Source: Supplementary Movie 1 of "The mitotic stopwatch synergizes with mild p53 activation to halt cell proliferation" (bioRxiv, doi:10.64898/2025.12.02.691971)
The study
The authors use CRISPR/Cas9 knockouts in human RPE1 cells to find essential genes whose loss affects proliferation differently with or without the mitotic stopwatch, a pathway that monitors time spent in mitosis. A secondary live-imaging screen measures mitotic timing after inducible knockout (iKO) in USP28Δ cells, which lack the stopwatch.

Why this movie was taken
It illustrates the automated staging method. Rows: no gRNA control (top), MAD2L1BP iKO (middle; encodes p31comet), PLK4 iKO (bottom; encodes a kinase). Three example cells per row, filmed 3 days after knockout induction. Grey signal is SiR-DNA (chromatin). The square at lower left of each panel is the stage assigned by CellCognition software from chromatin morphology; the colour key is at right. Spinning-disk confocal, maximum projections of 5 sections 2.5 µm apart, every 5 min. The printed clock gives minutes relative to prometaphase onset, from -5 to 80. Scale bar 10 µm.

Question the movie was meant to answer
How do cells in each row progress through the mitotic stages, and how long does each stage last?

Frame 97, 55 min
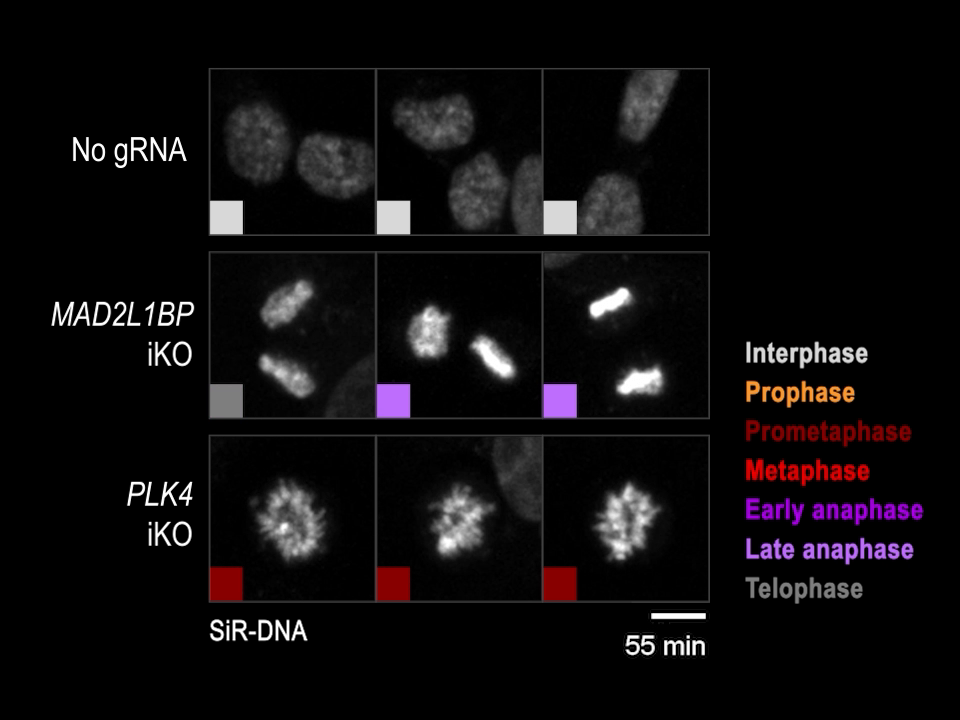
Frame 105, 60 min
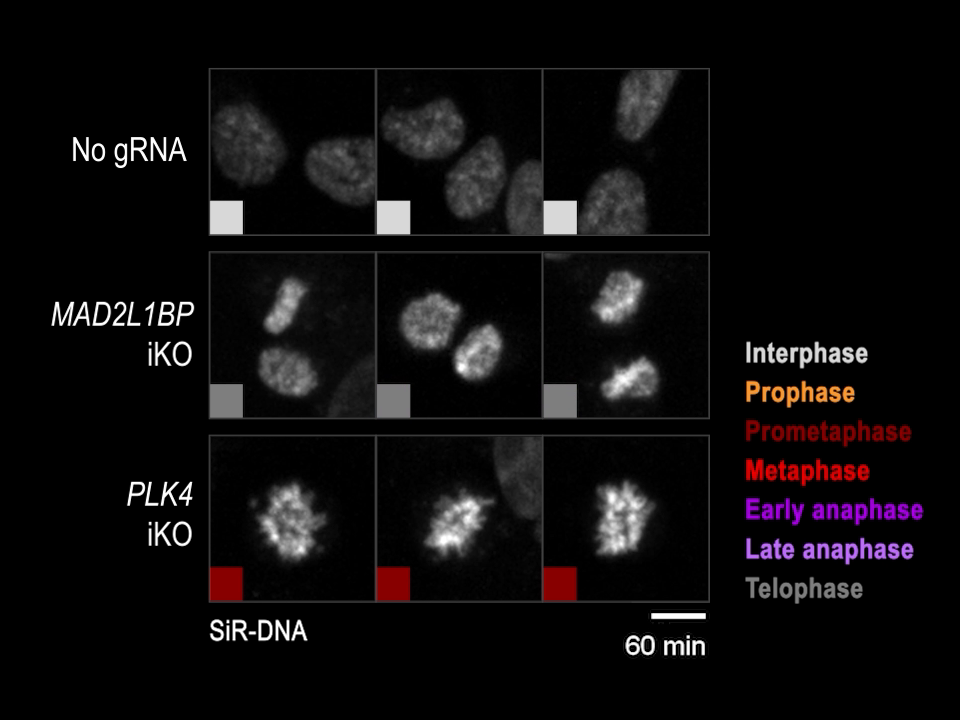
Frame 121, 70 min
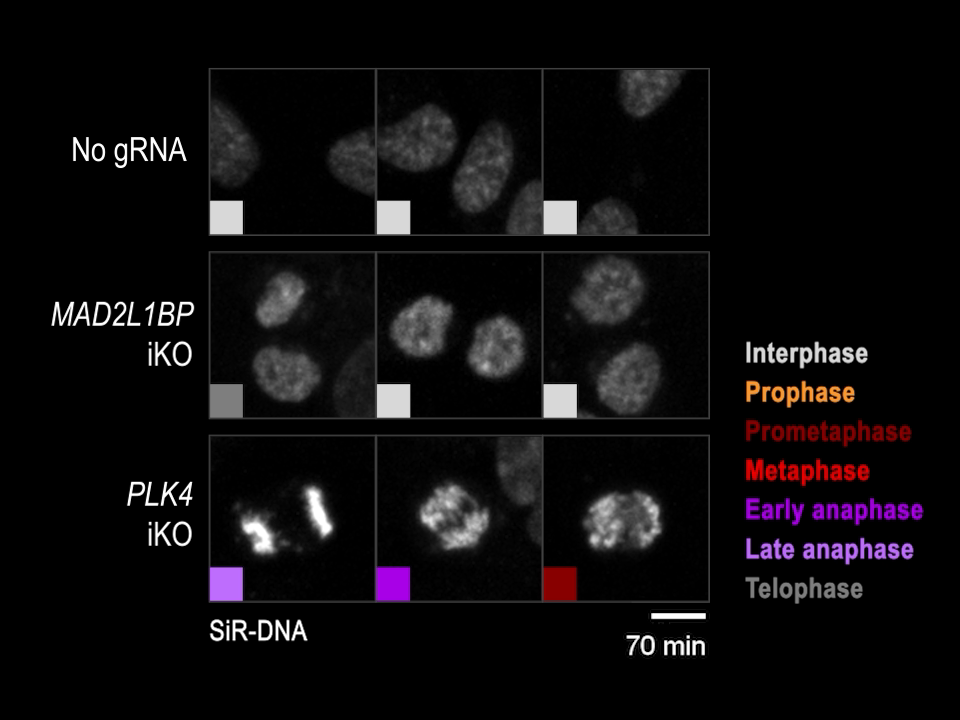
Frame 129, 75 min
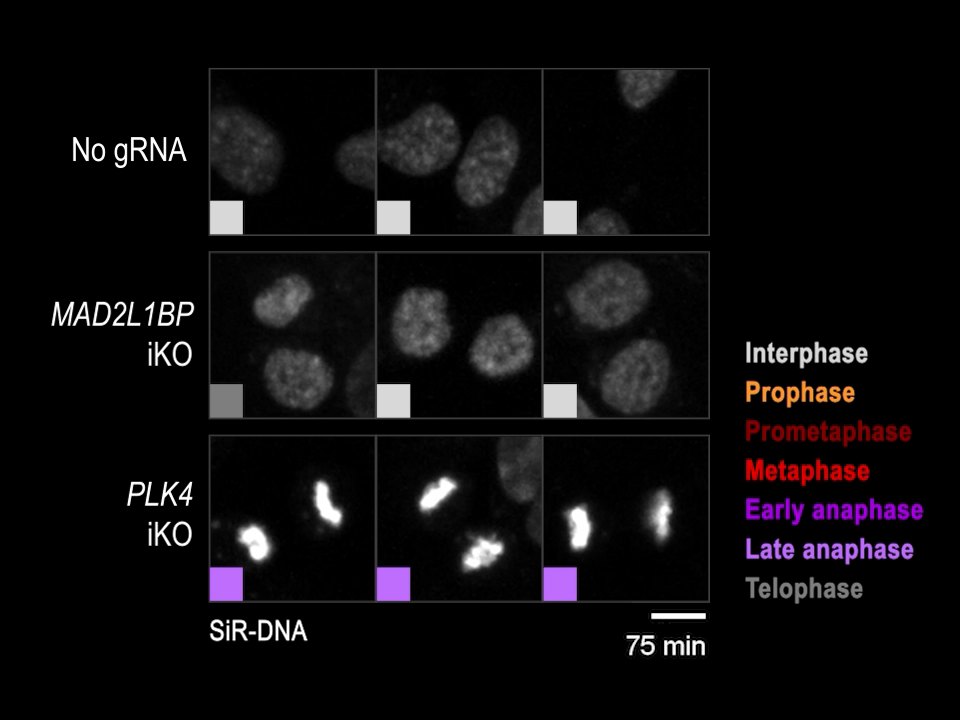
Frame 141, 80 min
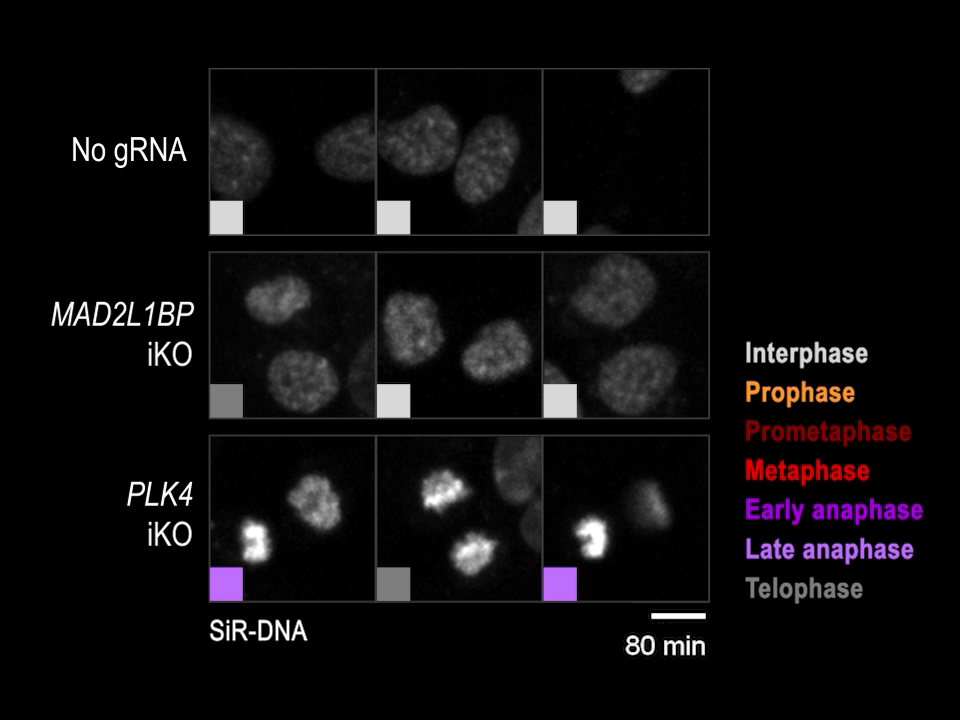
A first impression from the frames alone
Anaphase follows bipolar organization faster than it follows alignment in control. Seen: the PLK4 clusters are still broad at 60 min. The second is band-like only at 60-65 min, and the third is still a wide block at 65 min, yet all three appear to have separating chromatids by 70 min. Control cells held a labelled metaphase for 10-15 min. Established: unattached kinetochores keep APC/C inhibited, and checkpoint output can fall as attachments accumulate. Inference: the late metaphase may be compressed, either because most kinetochores already carried microtubules on a monopolar array, leaving little signal to silence, or because the checkpoint had weakened during the hour-long delay. The second explanation would mean anaphase starting before complete alignment. Missed metaphases from 5-min sampling or tilted views could also explain it.

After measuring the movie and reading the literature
Skipped metaphase: half the cells, cause untested
Two of the three centrosome-kinase (PLK4) knockout cells shown go from a thick chromosome cluster to separating chromosomes without a visible thin plate, but in the authors' own plot 24 of about 45 delayed cells do hold a plate about as long as normal cells, and why the other 21 show none cannot be told from this movie.

What is not known comes first. The movie shows chromatin only. When the spindle became bipolar, whether kinetochores were attached and whether the checkpoint had weakened cannot be tested here, and no cause is shown.

A cell without centrosomes needs up to an hour or more to organise its chromosomes. The first reader saw three PLK4-knockout cells go from a broad cluster at 60-65 min to separating chromatids at 70 min and suggested that metaphase is compressed.

The pixels support this for two of three cells. The last image before anaphase is 4.6-5.1 um wide in controls and 8.0, 5.7 and 8.9 um in PLK4 cells 1-3. The excess in cells 1 and 3 survives four thresholds. Cell 2 held a plate for two images, as many as the shortest control, despite a prometaphase label, though it was still slightly wider than control. All three then separated at control speed.

The wider sample is in Fig. 3a. The movie shows rows 1, 3 and 4 of its five PLK4 still rows; the two left out hold narrow plates. Reading the raster by eye, 24 of about 45 delayed cells have a labelled metaphase, median 15 min, about the control length; 21 have none. So compression is not general. That claim covers these delayed PLK4 cells only and does not explain the 21.

For those, no cell has exactly one metaphase image, whereas 2-min plates missed by sampling should leave about 14. This favours plates hidden from view or from the classifier, but label smoothing could also produce it. Tilt is supported in only one of three cells: cell 3, about 31-36 degrees, with one sister leaving focus. Cell 1 looks edge-on at 75 min and resists this account; it may already have been splitting at 65 min, had a plate under 5 min, or divided from a thick block. Also against tilt alone, seven no-plate cells cluster at long delays (p = 0.066), although late and early rows do not differ significantly (7/12 vs 14/33, p = 0.50).

Checkpoint weakening is the least likely: acentrosomal cells keep BubR1 and Mad2 on kinetochores through the delay and need the checkpoint to divide. RTTN-null RPE1 cells show that spindles without centrioles tilt.

The paper's text reports only a longer prometaphase; its raster plots the missing metaphases. Extended Data 1, 3 and 5 add nothing. What remains is a possible subset that divides from an uncompacted block, about 20% likely, needing tubulin and 3D imaging every 30-60 s.

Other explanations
All concern the ~21 no-plate cells, all untested. (a) Loose, thick plate or barrel on an acentrosomal spindle, attachments complete and checkpoint properly satisfied: ~25%. For: widths of cells 1 and 3 at every threshold, cell 2 slightly wide too. Against: 24 of ~45 cells make labelled plates; no tubulin. (b) Real plate under 5 min because most kinetochores were already attached: ~15%. For: cell 1. Against: no one-image cells (expected ~5 for 1-min, ~14 for 2-min plates), unless labels were smoothed; normal monopolar attachments are destabilised. (c) Checkpoint weakening or slippage with time: ~10%. For: run of seven no-plate cells at long delays (p = 0.066); some rows pass straight to telophase colour. Against: 7/12 vs 14/33 is not a significant trend; the longest rows also include long metaphases; Fong et al. detect BubR1/Mad2 on kinetochores through the acentrosomal delay; 3 of 3 movie cells separate two masses at control speed, with faint trailing material in cell 1. (d) Larger chromosome mass: ~5%; plate length 12.7-13.5 um is not above control 13.8-14.7.

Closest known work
Nearest opened: PMC11296703, acentrosomal RPE1/U2OS: NEBD to anaphase lengthened by the checkpoint, later stages not, division fails if the checkpoint is off. Same: long delay, then normal-length exit. Differs: passages read do not separate prometaphase from metaphase. Left as new: only the split within PLK4 knockouts into cells with and without a labelled plate, which the source already plots in Fig. 3a, so little. PMC4946878 (opened): checkpoint proteins stay on kinetochores through the acentrosomal delay; against weakening. PMC8229632 (opened): RTTN-null RPE1 have fewer astral microtubules and tilted spindles; different gene. PMC4686653 (opened): stable attachment can silence the checkpoint without bi-orientation, but only with Hec1-9A. PMC4686852: abstract only. Reference 24 (Meitinger 2020) not opened.

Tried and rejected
Calling the whole pattern an artefact (my first draft): withdrawn, because tilt is supported in 1 of 3 cells and 21 of ~45 cells remain unexplained. Stage boxes as evidence of plate absence: rejected, cell 2's plate and cell 3's 70-min anaphase are both labelled prometaphase. Threshold artefact: rejected at four thresholds. Altered anaphase speed: rejected. Trend of missing plates with delay: Fisher p = 0.50, run test p = 0.066, inconclusive. Forced two-cluster separation at 65 min discarded, profiles show no gap. The width method finds plates in 6 of 6 control and MAD2L1BP cells. Raster counts are by eye from zooms; a few rows may be wrong. Late-anaphase pixels saturate (254-255), so intensity ratios are approximate.

